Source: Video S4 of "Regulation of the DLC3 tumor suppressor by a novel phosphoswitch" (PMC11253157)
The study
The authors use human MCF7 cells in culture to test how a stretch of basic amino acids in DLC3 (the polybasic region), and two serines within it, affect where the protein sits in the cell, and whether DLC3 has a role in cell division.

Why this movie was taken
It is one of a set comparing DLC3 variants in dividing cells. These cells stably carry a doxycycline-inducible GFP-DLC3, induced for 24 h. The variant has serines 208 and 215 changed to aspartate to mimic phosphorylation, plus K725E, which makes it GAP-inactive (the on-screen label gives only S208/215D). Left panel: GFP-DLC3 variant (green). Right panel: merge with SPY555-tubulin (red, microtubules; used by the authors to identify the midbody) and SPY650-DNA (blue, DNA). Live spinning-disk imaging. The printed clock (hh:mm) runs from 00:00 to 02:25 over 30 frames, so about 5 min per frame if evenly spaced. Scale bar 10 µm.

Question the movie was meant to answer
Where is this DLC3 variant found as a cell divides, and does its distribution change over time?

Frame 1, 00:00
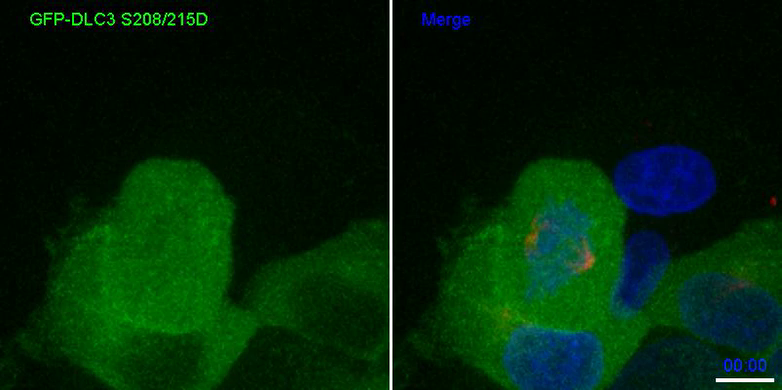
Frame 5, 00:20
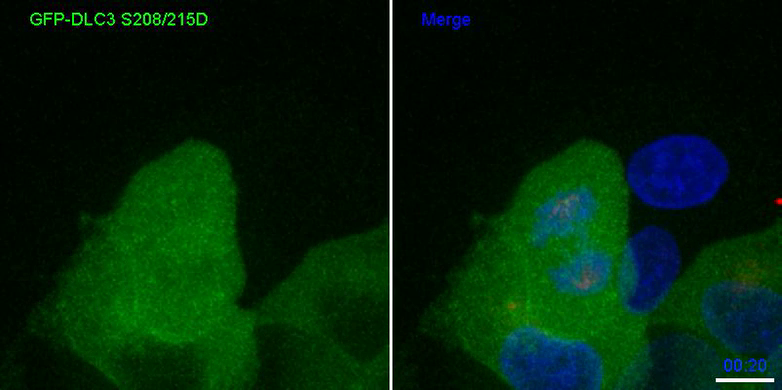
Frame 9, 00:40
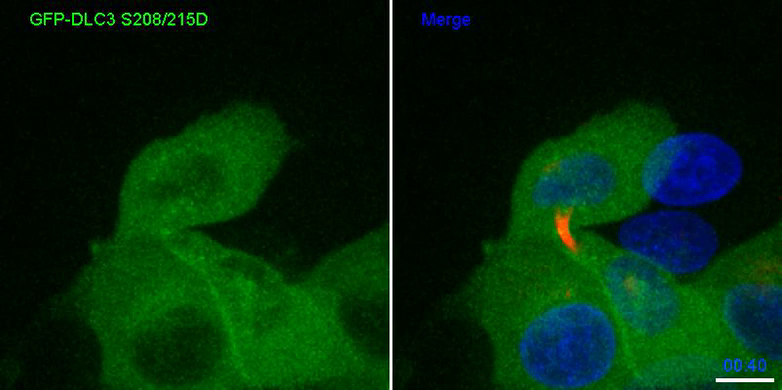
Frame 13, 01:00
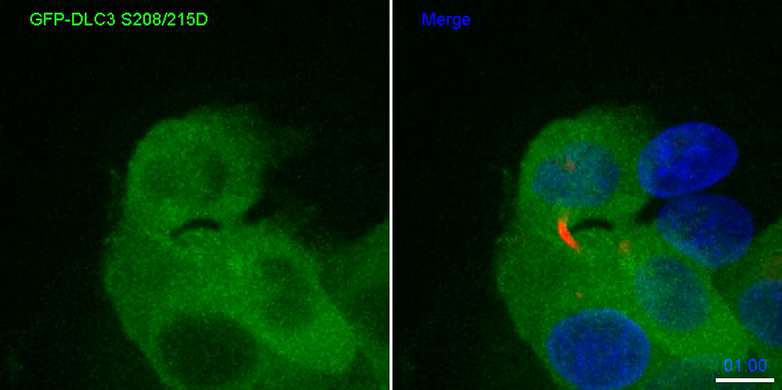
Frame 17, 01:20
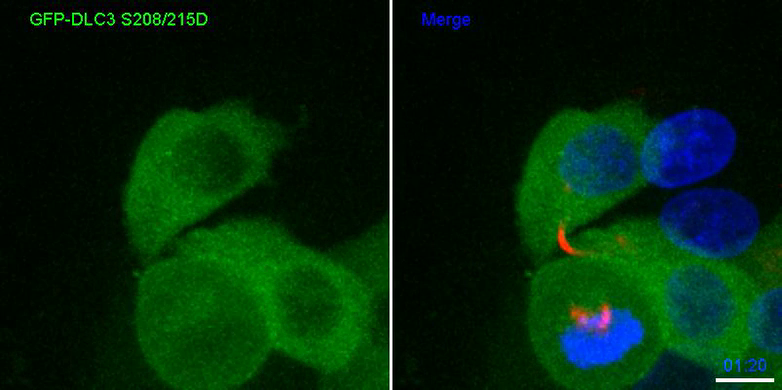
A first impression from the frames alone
One-frame burst of GFP-DLC3 spots at the start of furrowing. At 00:25 bright GFP-DLC3 spots appear in both halves of the dividing cell and are mostly gone by 00:30, while expressing interphase cells do not become equally speckled. An otherwise cytosolic variant may briefly join vesicles, for example endosomes that restart traffic at mitotic exit. If so, some DLC3 binding site works without an intact polybasic charge patch. Fewer, weaker spots in the mitotic neighbour around 01:35-01:45 and again at 02:25 mean a strict link to mitotic exit is not established. The vesicle identity is inference.

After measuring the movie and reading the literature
DLC3 spots flare briefly as one cell furrows
In one dividing human cell, a mostly diffuse form of the protein DLC3 gathers into small spots for about five minutes as the cell begins to pinch; a second DLC3 form did so at the same stage, wild type later, and what the spots are is untested.

What the spots are cannot be tested here: there is no vesicle marker, z-stack, GFP-alone division or second anaphase of this variant. The one available test of a strict tie to mitotic exit came out against it. The spots themselves are real.

In the central S208/215D cell, ten peaks outside the midzone appear at 00:25 as it begins to furrow (2.77 per 100 µm², against at most 0.49 before). Maximum contrast is 0.363, against at most 0.203 before, with steady brightness and noise. There are no dark counterparts, and shifting the outline leaves 6-10 peaks. Five remain five minutes later, so 'one frame' means a sharp peak with a tail.

Across the movies, 2 of 5 dividing GFP-DLC3 cells show a rise at furrow start: this one and K725E, whose burst is stronger and lasts at least four frames. Wild type becomes clearly speckled only about 20 minutes after furrowing, once furrow and cortex signal is removed; Fig 4A shows those daughters without comment. S208/215A goes the other way: its brightest spots, equal in contrast to this burst, are in metaphase and fade at furrowing. ΔPBR starts in anaphase and is noisier; at low thresholds it scores as high as the burst, and only the brightest spots can be called absent.

The mitotic neighbour, still before anaphase, has four peaks at frame 20 and again at frame 30, 65% of the burst density. Spots are therefore not confined to mitotic exit.

The best inference is that some DLC3 sits on endomembranes, probably recycling endosomes, and becomes more visible around furrowing. DLC3 is already placed on Rab8 and RhoB endosomes and linked to SNX27, and FIP3 moves onto membranes in the same window. The main rival is focus: chromatin edges are sharper at frame 6, while a neighbouring nucleus is nearly unchanged. Interphase patches score zero but are small.

The proposed binding without an intact charge patch is not established. S208/215D retains the basic residues, and the deletion is inconclusive. That charge sets spot duration rests on one cell of each kind.

The figures of this experiment, 4B and S3, show only the later midbody stage; no retrieved text, nor Figs 1, 3, S2 or S4, reports the spots. What remains new is timing in very few cells. It is a small lead for z-stacks with endosome markers, GFP alone and many anaphases.

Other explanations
1. Focal plane or cell-height change brings existing spots into view; about 28%. For: the cell changes height while furrowing; chromatin edges are sharper at frame 6 (0.97, 0.92) than frames 5 and 7 (0.65, 0.63), though compaction could do this; the Methods passages read state no z-stack for this movie. Against: a neighbouring interphase nucleus keeps similar sharpness in frames 5-6 (1.15, 1.13; 0.95 at 7), and K725E spots last at least four frames. Needs z-stacks; cannot be run.
2. Vesicles carrying DLC3 all along cluster, enlarge or come and go through mitosis; about 15%. The neighbour and S208/215A metaphase spots favour this. Needs a vesicle marker; cannot be run.
3. GFP or GFP-DLC3 aggregates; about 10%. Needs GFP alone in division; not supplied. Loss within 5-10 min argues against stable aggregates.
4. Noise, bleed-through, gain jump or duplicated frame; under 2%. Against: no dark counterparts, mainly green spots, flat background and normal frame differences.

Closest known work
Nearest opened: PMC6952795 (by keyword), a review: DLC3 on Rab8-positive recycling compartment and RhoB endosomes, and on endomembranes through SNX27. Same protein and likely compartment; the passages read do not cover dividing cells. Left as new: only the timing of visible spots around furrowing, in few cells and without a marker.
PMC11253157 (source, opened): PBR, junctions, midbody; no spot burst found.
PMC3310825 (opened by keyword): FIP3 moves from cytosol to membranes from anaphase to telophase; its S>D and S>A mutants localise like wild type. Same window, different protein.
PMC12852427 (abstract only): Annexin A2 structures appear in prometaphase and vanish at telophase; similar look, different protein and longer-lived.
PMC2198941 (opening only): membrane recycling falls in prophase, surface area recovers late in mitosis; background.
PMC5854602 (opened by keyword): DLC3 in fly epidermis; no mitotic spots in the passages read.

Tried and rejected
Whole-field count: frame-6 rise seen but cells mixed, and late frames also reach 6 peaks against 9. First per-cell count spoiled by edge overshoot, worst in ΔPBR; replaced by masked filters.
ΔPBR as a clean negative: rejected. It scores 2.18-4.97 per 100 µm² at 0.15 and 0.40-1.00 at 0.20, as high as the S208/215D burst (2.77, 1.11), with dark peaks in several frames and fine noise of 0.040-0.048. At 0.25 it has 0-0.18 (equal dark) against 0.76 in S208/215D; injected spots raise it to 0.43-0.92, so only an absence of the brightest spots is supported.
Wild-type rise at 10 min: narrowed. Raw counts included furrow and cortex, and at 0.15 dark peaks nearly match bright ones (11 and 9 at frame 10); only the 0.20 counts after removal are used.
S208/215A rise at frames 10-12 (3-5 peaks at 0.20): partly on the new contact (a check picture), not counted as a repeat.
Dark-peak controls were not run for K725E frames other than 8. Central-cell and K725E outlines were hand-drawn.

